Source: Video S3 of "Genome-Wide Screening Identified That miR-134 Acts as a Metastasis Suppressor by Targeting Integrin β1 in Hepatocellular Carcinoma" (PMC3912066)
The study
The authors transfect cultured SK-HEP-1 cells, used as a hepatocellular carcinoma line, with individual human microRNA mimics (646 in total) and film them in a wound-healing assay to ask which microRNAs alter cell movement.

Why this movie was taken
It is one of three example videos from the assay; the others show negative control and miR-891a. Here the cells received miR-134 mimic (methods: 50 nM, 48 h before plating). They were plated around an insert for 24 h; removing it leaves a cell-free gap, the "wound", between two cell sheets. Single panel, greyscale transmitted light, no fluorescent marker, 10× objective, 37°C and 5% CO2. Methods give one image every 30 min for 24 h; the file has 144 frames, many repeated, so the exact time per frame is uncertain. No clock or scale bar is printed.

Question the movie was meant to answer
How do the cells at the two edges behave after the insert is removed, and how does the width of the gap change, if at all, over the recording?

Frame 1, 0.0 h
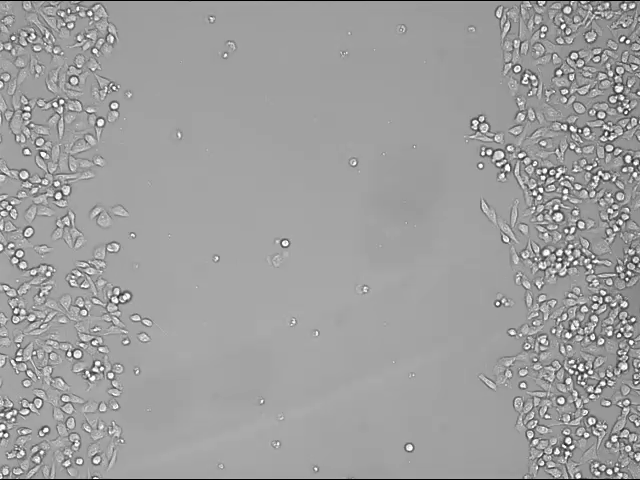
Two populations of SK-HEP-1 cells face each other across bare substrate, newly freed from the insert that confined them. In culture these cells are mesenchymal-like, with loose cell-cell contacts, so a gap usually closes as individual cells push out actin-driven lamellipodia, grip through integrin adhesions and pull their rears forward by myosin contraction, with division adding some cells behind. The miR-134 mimic, loaded into Argonaute, should already have been repressing its target mRNAs for about three days. In neurons, one such target is LIMK1, an actin regulator; whether that matters here is a guess. The assay asks whether the altered cells still invade free space.

At this moment the gap is open, more than fifteen cell lengths wide, and holds only scattered round cells or debris, probably left behind when the insert was lifted. Many cells are attached and spread as spindles or polygons, and a few elongated ones already protrude from both margins, though one frame cannot show whether they are moving. Neither sheet is truly confluent: the left has bare patches, and the right is denser. Numerous bright, round cells, clustered especially on the right, could be mitotic, poorly attached or dying; their clumping makes mitosis alone unlikely.

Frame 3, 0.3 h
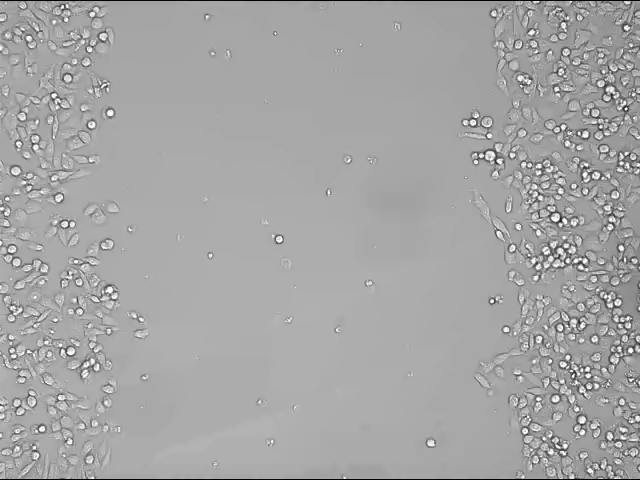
The attached cells are active at their edges, but neither sheet has measurably advanced. Both margins and the stationary debris shift together by about half a cell width, which is stage drift, and the gap width is essentially unchanged.

Relative to its neighbours, the outermost elongated cell on the right margin has pushed its tip slightly further into the gap and broadened it into a thin, pale lamella. A spindle cell lower on that margin has also stretched gapward. Actin polymerisation probably drives these extensions, so the miR-134 mimic has not abolished protrusion.

Other edge cells do the opposite: a polygonal cell has rounded up, a spindle behind the leading pair has shortened, and a pointed cell lower down is now a bright sphere. Contraction with lost adhesion, or mitotic entry, could explain the rounding; no division is visible. Several small round bodies in the gap have shifted or disappeared independently, probably loose material carried by the medium rather than crawling cells.

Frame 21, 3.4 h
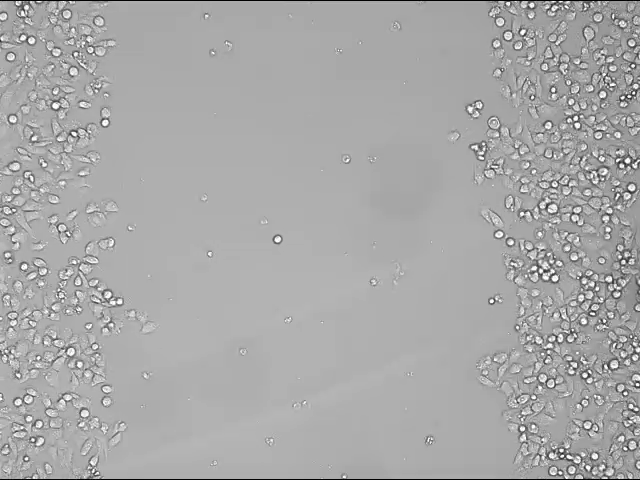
The SK-HEP-1 cells keep changing shape at both margins, but this produces almost no net migration: against stationary debris, the gap is only about 1% narrower. On the right, the outermost elongated cell of the leading pair has lost the long tip noted earlier and drawn back into a shorter spindle, so that extension did not become lasting forward movement. The narrow cell behind it has rounded up. Actin may be pushing membrane out without adhesions maturing enough to hold it, though mimic-treated cells alone cannot show that miR-134 causes this.

One cell does turn protrusion into displacement. Higher on the right margin, a spindle pointing into the gap appears to contract toward its tip, rounds briefly and reflattens as a small oval cell, its body about one cell length further gapward and now detached from the sheet. Lower down, a few cells have become a broad, flattened group, and on the left the small outlying group has spread and edged forward by about half a cell length. The large clump of round cells on the right has thinned. A round body in the gap has turned granular and irregular, possibly blebbing as it dies. No division is clear.

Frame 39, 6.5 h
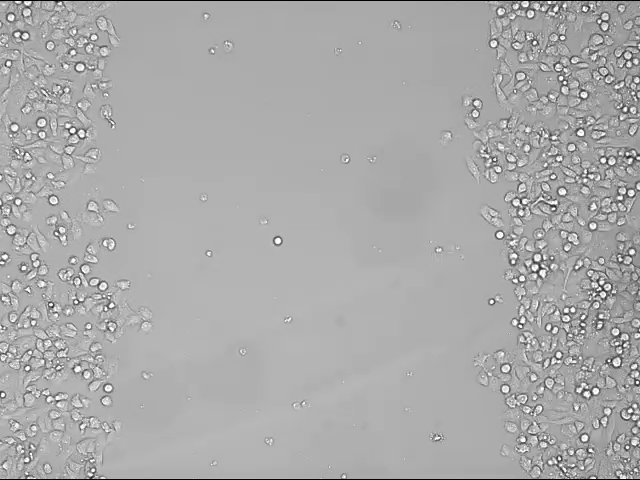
The SK-HEP-1 cells still spend their motility on cycles of extension and retraction, with little lasting gain at either margin. Against the stationary debris, the gap is almost unchanged in width. On the right, one edge cell stretched a pointed process gapward for over an hour, then lost it, leaving rounder cells there. The outermost elongated cell shortened beside a bright round cell, then re-extended in place. The broad group lower down now includes round cells, so part of its earlier spreading has reversed. Contraction probably overcomes weak or short-lived adhesions, although poor cell health or mitotic rounding could look similar.

Movement is not abolished: a single cell ahead of the right margin has crept about half its length into the gap, and a new spindle has formed behind it, but it lies along the edge. The left outlying group has flattened without clear advance. A granular body low in the gap has fragmented, consistent with cell death.

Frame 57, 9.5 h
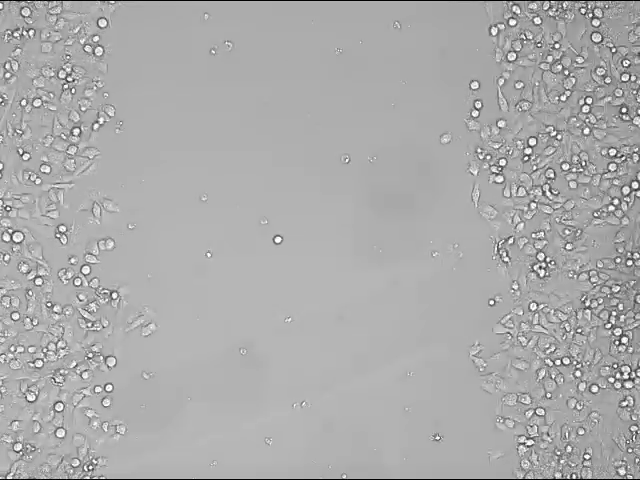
The SK-HEP-1 cells still crawl and spread, but much of that movement runs along the wound edge or is confined to small patches, so the gap stays almost as wide as before. The pointed cell on the right margin first lengthened, then its body slid about one cell length parallel to the edge. This suggests that it can complete a protrusion, grip and rear-release cycle, so the weak adhesion I proposed earlier cannot apply equally to every cell.

Lower on the right, cells fan out gapward by roughly a cell length, and round cells in the broad group give way to flattened ones with pale lamellae, so some rounding was probably reversible. Between these regions, edge cells have become dark, crumpled strands, probably from retraction or death. The single cell ahead of the margin has compacted without advancing. The left outlying group has become oblique spindles, gaining only a fraction of a cell length. Local gains are not yet becoming collective closure.

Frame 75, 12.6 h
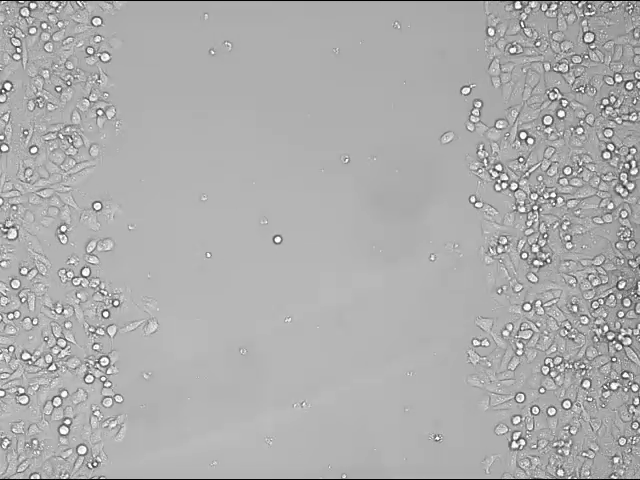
The right margin gains ground mainly by cells spreading into its indentations, and probably by division, so the gap stays nearly as wide as before. The pointed cell that slid along the edge pulls in to a bright sphere, leaving a thin fibre behind it, and two smaller round cells then sit side by side in its place. That order suggests mitotic rounding followed by cytokinesis, which would be the first probable division seen here. A spread cell in the lower group likewise gives way to a round pair, perhaps a second.

Where I described dark, crumpled strands, flattened cells with pale lamellae now fill the edge, so that spot was not lost permanently; either those cells respread or neighbours moved in. The lower group pushes its lamellae about half a cell length gapward.

The single cell ahead of the margin elongates but stays put, and the left outlying pair barely advances. Protrusion and probably proliferation persist, while sustained, directed migration remains weak.

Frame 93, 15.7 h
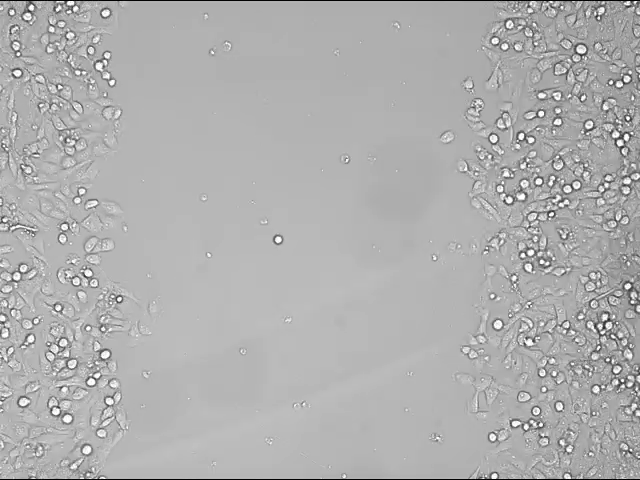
The SK-HEP-1 cells at both edges keep cycling between rounding and respreading, and division now looks more certain, but it adds cells at the margins without moving them far. On the right, the two round pairs I called probable divisions give way to flattened cells, as expected of daughters re-forming adhesions after cytokinesis, although neighbours moving in cannot be excluded. In the lower group another cell swells to a bright sphere, and a pair of smaller round cells then takes its place, probably a third division. Just above it, a larger sphere stays round for roughly two hours without dividing, so it may be delayed in mitosis or poorly attached.

The left edge divides too: a sphere there becomes a pair of small round cells that stay round for about two hours before beginning to flatten, and a second sphere behind it has also given way to a pair. Slow respreading after division may be one reason so many cells are round.

Lower-group lamellae gain about half a cell length. The lone cell ahead of the right margin stays put and rounds slightly. The left outlying cells stretch gapward, then flatten with no lasting advance. Against the stationary debris, the gap narrows by about 2% over this interval, so miR-134-treated cells can apparently divide and spread but show little persistent, directed migration.

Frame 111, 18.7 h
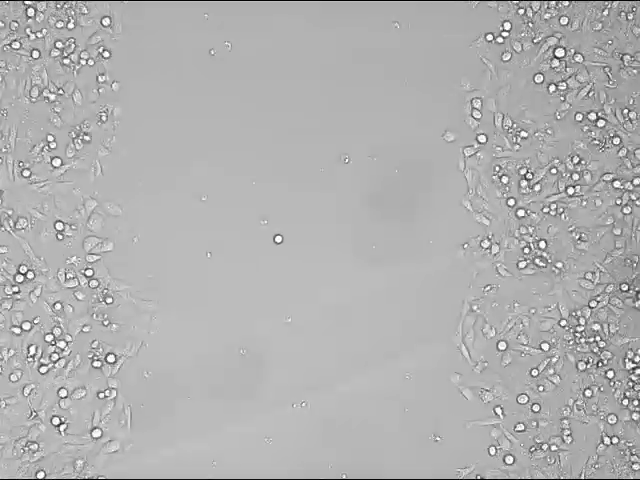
The right margin evens out as cells fill its deepest indentation, but the edge cells gain only about one cell length there and less elsewhere, so the gap stays wide open. New edge cells stretch out parallel to the wound in both the middle and lower margin, which suggests that spreading and sideways alignment are outpacing directed invasion.

The large sphere I thought might be stalled or poorly attached gives way to a pair of smaller round cells within about an hour, after some three hours spent round, so slow mitosis now looks likelier. An edge cell higher up also rounds into a doublet, and flattened cells then occupy its place, probably another division with respreading.

Behind the lower right edge, the sheet looks bare and debris-strewn where flattened cells lay before. The whole image softens over these hours, so very thin cells could be there unseen; outward movement of edge cells without followers, or local loss, remains possible but is not shown. A granular, fragmented cluster at the margin fits local death. The lone cell ahead flattens without advancing; the left outlying group extends thin processes but gains little ground.

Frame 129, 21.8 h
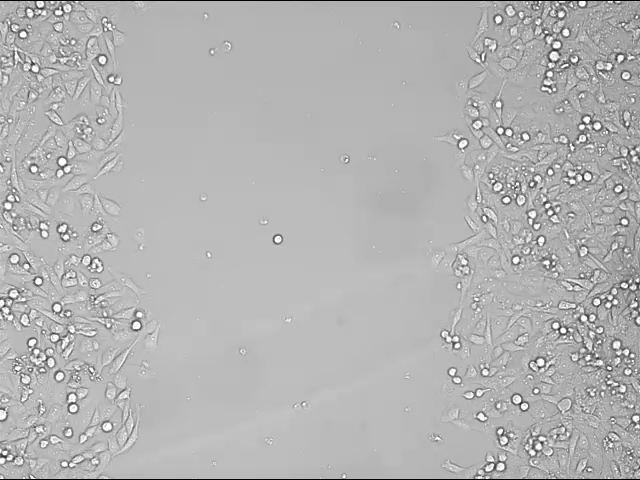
The SK-HEP-1 cells now gain ground on both sides faster than in any earlier interval, although most of the gap is still open: it loses about 5% of its original width in these three hours, against 1–2% in each earlier one. At the right margin, pale lamellae have spread over the indentation and reach about a cell length further gapward. Flattened, elongated cells cover the area behind the lower right edge that had looked bare; with the image sharper again, some were probably there all along. The lone cell ahead, compact for hours, flattens and extends a pointed process into the gap, while the margin catches up with its rear.

These gains come with reversals. A long spindle on the lower right edge gives way to a cluster of round cells, through retraction or mitosis, and a granular, blebbed cluster by the filled indentation probably contains dying cells. On the left, a leading star-shaped cell rounds up and is followed within half an hour by a small doublet at the same place, probably a division; by the end one small round cell sits beside a neighbour that has itself been round for over an hour. Left-edge spindles lie mostly along the wound and gain under half a cell length.

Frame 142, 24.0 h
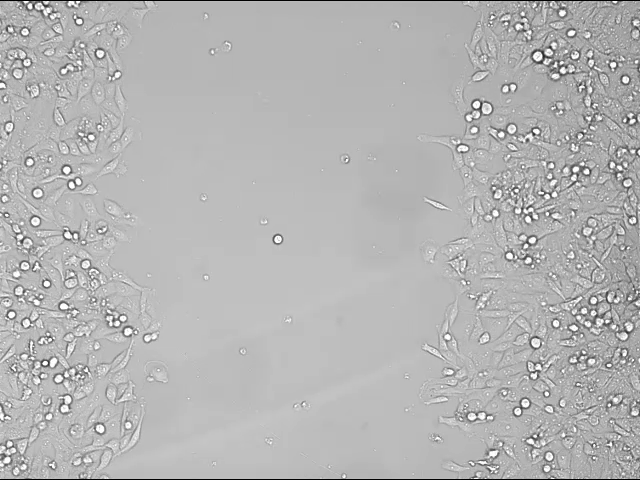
The SK-HEP-1 cells make their clearest gapward moves yet, several of them as individuals, and the gap narrows at its fastest rate of the recording, though most of it is still open at the end. On the lower right edge, the round cluster flattens within about an hour into a fan of spindles pointing into the gap. That rounding was therefore temporary, probably retraction or mitosis, rather than death. Higher up, a spindle pushes out from the margin, separates from it and has moved about a cell length by the end, fitting the loose cell-cell contacts of this line. The cell with the pointed process lengthens it by roughly half a cell length.

On the left, a flattened leading cell rounds up, stays spherical for about an hour, then gives way to two smaller round cells: probably a division at the very edge. Below it, a broad cell spreads a lamella ahead of its neighbours.

These miR-134-treated cells can protrude, detach and probably divide, and by the end the gap has lost about a fifth of its starting width, roughly half of that in the last five hours. Whether the mimic limits migration requires comparison with the negative control.

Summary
SK-HEP-1 cells move by extending a protrusion, gripping the substrate and pulling the rear forward, here without a visibly cohesive sheet. From 0.3 to about 9 h, miR-134-treated cells at both margins extended and retracted repeatedly, while many others stayed round. Protrusion was therefore present but rarely became lasting advance, apart from one cell that moved about a length into the gap and detached; weak adhesion or excess contraction could explain this, though neither was measured.

From about 9.5 h, cells flattened, slid along the edge and filled its indentations. Probable divisions appeared from 12.6 h on the right and soon after on the left, with rounded cells giving way to pairs that later seemed to respread. At 18.7 h, many edge cells lay along the wound. From then on both margins advanced faster: by 24 h, spindles and lamellae pointed into the gap, one spindle had separated from the margin, and both sheets were flatter and better filled. Granular, fragmenting bodies suggest some death throughout.

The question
Both edges advance unevenly but do not close the wound. Measured against stationary debris, the gap is about 1% narrower at 3.4 h, 4% at 9.5 h, 6% at 12.6 h, 10% at 18.7 h and 20% at 24.0 h, so half of the narrowing falls in the last five hours. These are estimates from ragged margins. The right edge gains about two cell lengths and the left a little over one, through spreading, individual crawling and probably division. The movie answers the descriptive question clearly, although exact timing is uncertain.

In the authors' negative-control movie the gap narrows steadily from the start, by about 11% at 9.5 h and 28% at 22.5 h, against about 16% here at the same time; in their miR-891a movie it has lost about two-thirds by 20 h. The miR-134 well therefore starts more slowly than this control. One field per condition, with different starting densities, cannot show that miR-134 is the cause; that needs replicate wells.

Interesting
1. Gapward movement comes late, as the sheets flatten, and its final pace at least matches the control's. The deficit is therefore mainly an early lag. The control sheets have flattened into nearly continuous layers within about 8 h, while the right-hand sheet here keeps about twice as many bright round bodies. The cells may need to recover adhesion before they can migrate. I am fairly sure of the sequence, but not the cause. Tracking cell area and speed beyond 24 h, with paxillin imaging and control mimic, would test it.

2. Edge cells often align along the wound before some point into it. Control edge cells do this too, so alignment alone is no sign of a miR-134 effect. In neurons miR-134 represses LIMK1 [PMC5237739], and altered LIMK1–cofilin control of actin could still slow the start here, but that is a guess. Phospho-cofilin staining and a miR-134-resistant LIMK1 rescue could test it.

3. Some edge cells stay round for an hour or more before pairs appear, one for about three hours, and apparent daughters can take about two hours to begin respreading. Division may add edge cells while briefly interrupting crawling, and mitosis may sometimes be slow. Division is probable, a mitotic delay uncertain. H2B-GFP imaging would time mitosis, a death dye would separate dying cells, and blocking proliferation would show its share of closure.

